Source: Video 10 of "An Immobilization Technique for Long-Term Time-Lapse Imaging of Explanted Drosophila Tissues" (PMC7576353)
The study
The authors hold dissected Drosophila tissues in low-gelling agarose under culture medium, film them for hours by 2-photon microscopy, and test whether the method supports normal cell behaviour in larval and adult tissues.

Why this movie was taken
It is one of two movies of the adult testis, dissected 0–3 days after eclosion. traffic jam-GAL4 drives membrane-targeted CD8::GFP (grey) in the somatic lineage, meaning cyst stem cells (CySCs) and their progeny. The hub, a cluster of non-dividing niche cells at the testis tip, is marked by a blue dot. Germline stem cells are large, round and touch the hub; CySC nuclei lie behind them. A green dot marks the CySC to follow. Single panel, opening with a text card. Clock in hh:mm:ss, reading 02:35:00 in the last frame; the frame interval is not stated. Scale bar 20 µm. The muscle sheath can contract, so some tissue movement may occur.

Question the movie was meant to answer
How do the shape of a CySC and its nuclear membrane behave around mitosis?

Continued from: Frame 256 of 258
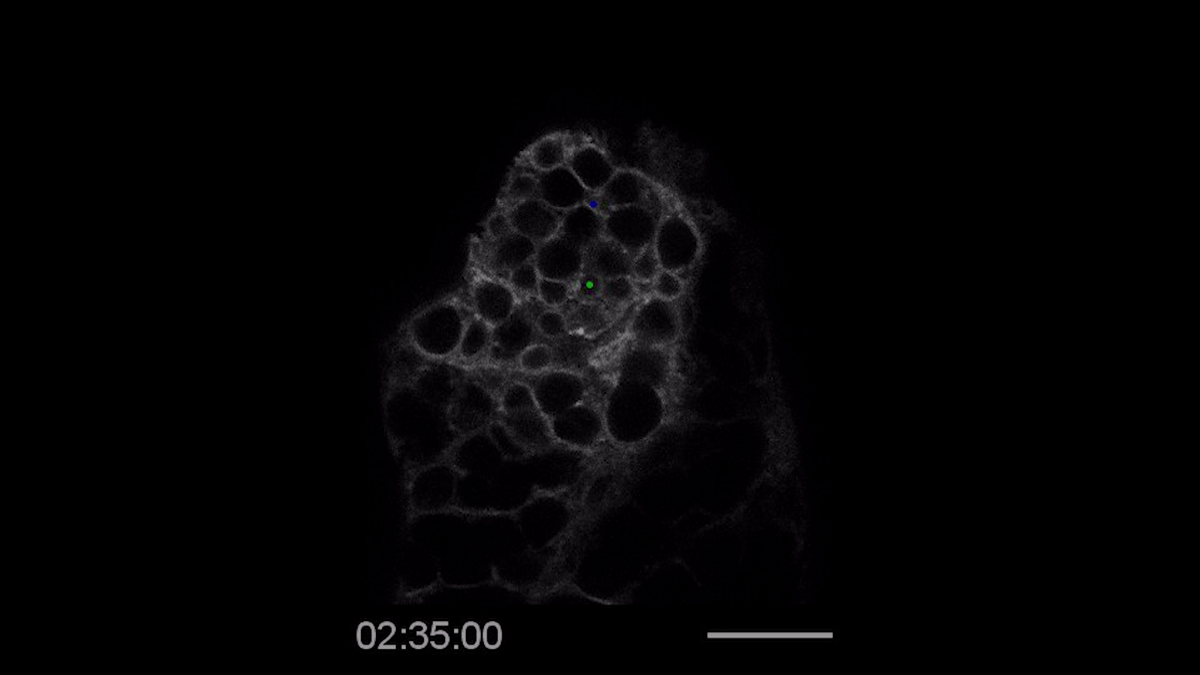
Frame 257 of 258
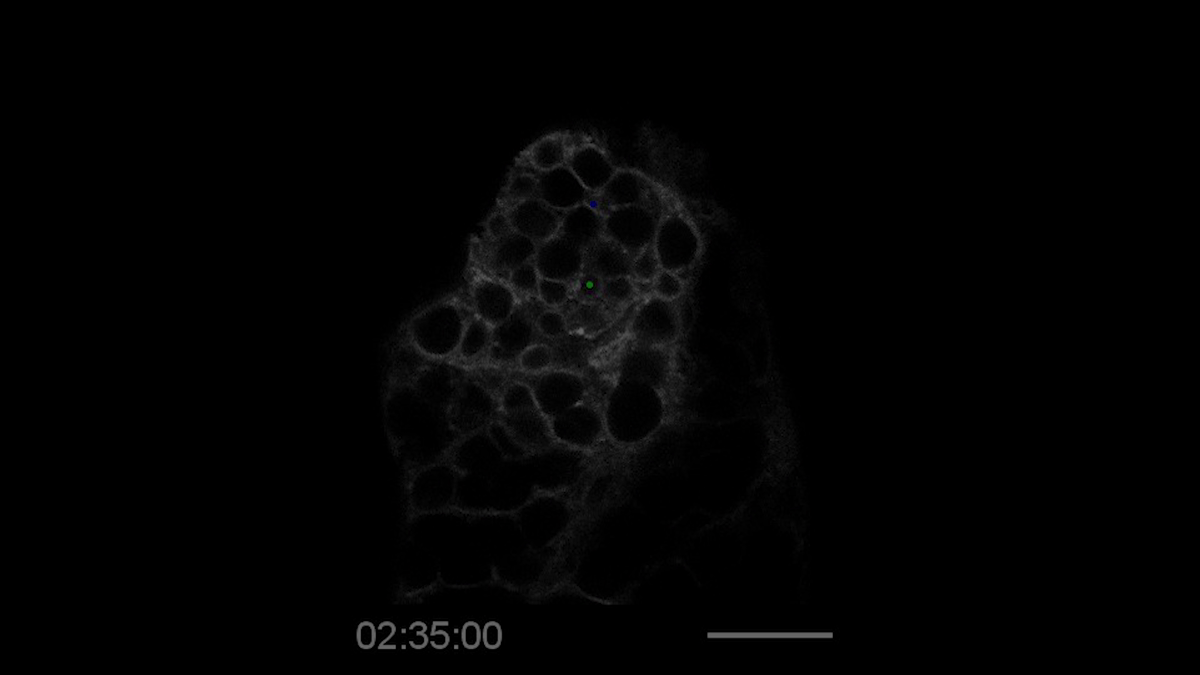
The testis did not change: the clock stays at 155 minutes, and the marked CySC, the two rimmed compartments beside it and the surrounding germ cells all keep their outlines. The even dimming of the whole tissue is the movie fading out, not loss of CD8::GFP, so the CySC is still best read as being in interphase.

The spacing of the time points helps explain why the division remains incomplete in this record. The clock advances in five-minute steps, while anaphase and furrow ingression in many animal cells take only minutes, so cleavage could fall between one or two images or outside this single plane. Its absence therefore does not argue against a completed division. Following the envelope without a gap would probably need faster stacks through the whole cell, with a separate envelope marker and labelled chromosomes.

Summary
At the testis tip, cyst stem cells (CySCs) wrap germ cells and, in other work, reach the hub's short-range signals through thin extensions. Traffic jam-driven CD8::GFP outlined this somatic lineage and the rims of its nuclei. From 0 to 55 minutes the marked CySC appeared to be in interphase, with a closed nuclear rim about 5 µm across at first and 5.2–6.1 µm from 20 minutes, and cytoplasm merging with its neighbours'. At 60 minutes the rim buckled; at 65 it was a lens about 3 µm wide pointing toward the hub; at 70 the cell was a compact body, 7–8 µm across, enclosing a diamond-shaped membrane that probably surrounded a spindle. At 75 minutes it was still double-outlined, with a smaller, rounder inner membrane. By 80 minutes this form was gone; no furrow was seen. From 85 minutes a small rimmed nucleus, probably a daughter's, lay among spread somatic cells, about 3.7 µm across at first and mostly 4–4.6 µm later where it could be judged. No second rounding occurred before 155 minutes. Rimmed nuclei flanked the cell both before and after mitosis, so they are probably neighbours, and the sister was not identified. The tissue repeatedly shifted through the imaged plane, so many other shape changes were probably different sections through the cells.

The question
Largely answered for shape, partly for the nuclear membrane. The CySC is spread at 0–55 minutes (frames 86–174), changes its nuclear outline at 60–65 (frames 176–179), is compact at 70–75 (frames 181–211) and no longer rounded from 80 (frames 214–257). Membrane encloses the nuclear region at each five-minute image from 60 to 75 minutes, changing from buckled to lens, diamond and small round outline, which supports the authors' title of envelope retention. In Drosophila neuroblasts the same CD8::GFP marker shows a continuous membrane around the spindle, made of layered, fenestrated sheets, after the pores come apart [PMC8491657]. What is unproven here is continuity between images and passage through cleavage into two daughters, because the rim is poorly outlined at 80 minutes and only one daughter is followed. CD8::GFP also labels ER, so retained envelope and surrounding ER cannot be separated, and nothing here reports pores, lamina or chromosomes.

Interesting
First, the inner membrane became a lens aimed at the hub at 65 minutes and a cornered diamond with paler layers outside it at 70. Spindle poles may pull on the envelope while ER gathers around it, and the lens may mean that the spindle began aligned toward the hub. Confidence is moderate for membrane around a spindle, low for its identity and orientation. Imaging tubulin, histone, lamin and an ER marker together at intervals under a minute would test this.

Second, labelled membrane gathered on the CySC's hub-facing side at 65 minutes and still capped it at 70, while the hubward seam became unclear; at 75 the cell was still drawn to a point toward the hub. The cell may be retracting its niche extension into its body, or keeping a short remnant of it, or the seam may have left the plane. Confidence is low. Labelling single CySC clones and imaging whole volumes would show whether contact persists through mitosis.

Third, bright CD8::GFP puncta were present in somatic cytoplasm at most time points, and one lay against the marked cell only at 80–85 minutes. The puncta may be endosomes and the later one a midbody: in the authors' other CySC movie a similar body lies between two tracked daughters. Confidence is low to moderate. Rab5, Rab7 and midbody markers would distinguish these.

